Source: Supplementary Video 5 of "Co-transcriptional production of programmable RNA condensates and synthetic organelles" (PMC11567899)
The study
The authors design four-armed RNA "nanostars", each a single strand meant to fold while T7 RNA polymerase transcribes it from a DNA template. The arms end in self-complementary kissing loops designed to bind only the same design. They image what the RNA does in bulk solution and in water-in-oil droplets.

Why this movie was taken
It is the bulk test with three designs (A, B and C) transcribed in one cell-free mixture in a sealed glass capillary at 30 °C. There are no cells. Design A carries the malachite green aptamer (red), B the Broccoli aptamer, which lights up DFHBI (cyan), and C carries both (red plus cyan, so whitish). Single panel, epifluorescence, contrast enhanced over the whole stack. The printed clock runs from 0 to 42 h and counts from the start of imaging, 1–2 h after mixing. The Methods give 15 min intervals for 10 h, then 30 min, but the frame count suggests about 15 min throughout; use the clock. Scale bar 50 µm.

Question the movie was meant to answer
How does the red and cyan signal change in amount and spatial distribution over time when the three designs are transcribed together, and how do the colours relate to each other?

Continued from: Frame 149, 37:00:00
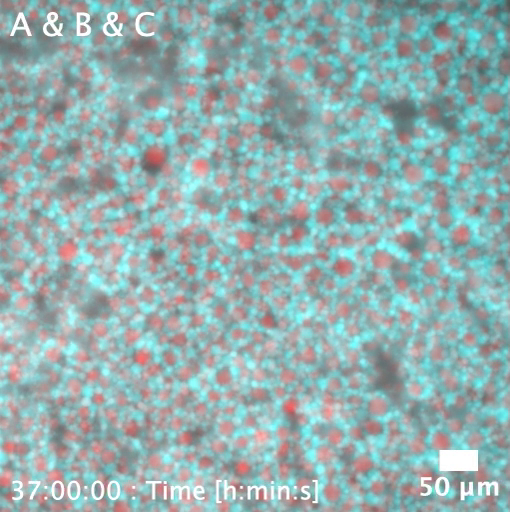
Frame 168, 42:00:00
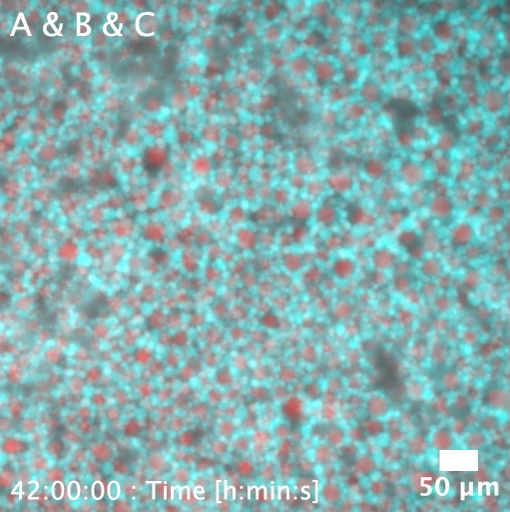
A's bodies are still coarsening at 42 h, but only in scattered places, so the RNA remains slowly fluid within a largely arrested layer. The A body beside the pale, aptamer-rich cluster near the lower edge broadens from roughly 16 to 22 µm. It becomes lobed and grows over about two to three hours from 37 h, then nearly holds. That burst and plateau fit fusion with adjoining A better than steady transcription, though a shift in depth could contribute. Left of centre, two neighbouring A bodies visible at 37 h join by about 39 h into one elongated body, which is still rounding at 42 h. Most other large bodies and the main gaps stay put.

Broccoli-rich grains look slightly rounder and more distinct. Malachite green keeps fading, by nearly 10% in five hours, while Broccoli barely changes, so some A bodies look duller even as they grow. By the end, A and Broccoli-rich RNA occupy clearly different bodies despite a day and a half of contact, which strongly supports selective loops. Pale grains fit C as a third phase, but overlap in depth keeps the identity of single grains probable.

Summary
T7 RNA polymerase makes three RNA nanostars together, and kissing loops gather each design into dense bodies. Neither aptamer is visible at clock zero. Dim pale specks appear throughout the field by 30 min, then become a ragged meshwork by 1 h whose strands carry both aptamers. It is probably mostly C, because C alone forms this same mesh in the companion movie while A and B alone form round droplets. A's malachite green puncta emerge at 1 h and are distinct dots by 1 h 30 min. From about 2 h the layer is largely arrested. Both signals rise to a peak near 12 h, as expected if transcription slows, although aptamer folding and dye binding also affect brightness. Soft clumps carrying both aptamers arrive abruptly at 6 h 30 min, 11 h 30 min and 12 h 30 min. Later change is mainly coarsening: A's bodies go from a median near 9 µm at 11 h to about 14 µm at 42 h, and become fewer. Pairs of visible A bodies fuse at 19–20 h, 24–26 h 30 min, 29–30 h and about 39 h, rounding over a few hours, so loops still exchange partners. By 42 h, A sits in rounded bodies up to about 25 µm among smaller Broccoli-rich grains, while the main gaps persist.

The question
Both aptamer signals rise together from almost nothing to about 12 h. Malachite green then falls by about 30% by 42 h, while Broccoli falls only about 5%, so the balance drifts toward Broccoli by loss of malachite green. In space, haze and a shared mesh change into discrete, coarsening bodies. The two patterns coincide more than chance at 1 h 30 min, match chance near 5 h, and increasingly exclude each other to 42 h. This supports selective loops for A, and probably B separating from C, since the brightest Broccoli structures lose their malachite green over the first hours. Early strands with both signals, a ragged form that only C shows alone, and persistent pale grains make C as a third phase likely. The study's confocal images after 48 h are reported to show three kinds of body. In this epifluorescence movie, A and B overlapping in depth cannot be excluded for any single grain. Display intensities are contrast-scaled, so amounts are relative only.

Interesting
First, adding C seems to freeze the whole mixture. In the companion movie, A and B at equal template reach round bodies with a median near 80 µm by 42 h, whereas A's bodies here reach only about 25 µm and Broccoli-rich grains stay smaller still. C's mesh probably cages both. I am fairly confident of the difference, but RNA amounts may also differ between samples. Lowering only the C template, or adding it late, would test this.

Second, A grows in local bursts inside the arrested layer (19–20 h, 24–26 h 30 min, 29–30 h and 37–40 h). Two partners can be seen before several of these, so fusion is well supported, and rounding within a few hours means A itself stays fluid. Confocal stacks with frequent frames, comparing A alone with the mixture, would separate caging from viscosity.

Third, malachite green fades from about 12 h in A's bodies and haze alike. In the companion movies it also fades in A alone and in A stars that cannot condense, so the fading does not need A to move between phases. Dye loss, bleaching, or aptamer or RNA decay remain possible. Unilluminated control capillaries, fresh dye added late and gels of RNA over time would distinguish these.

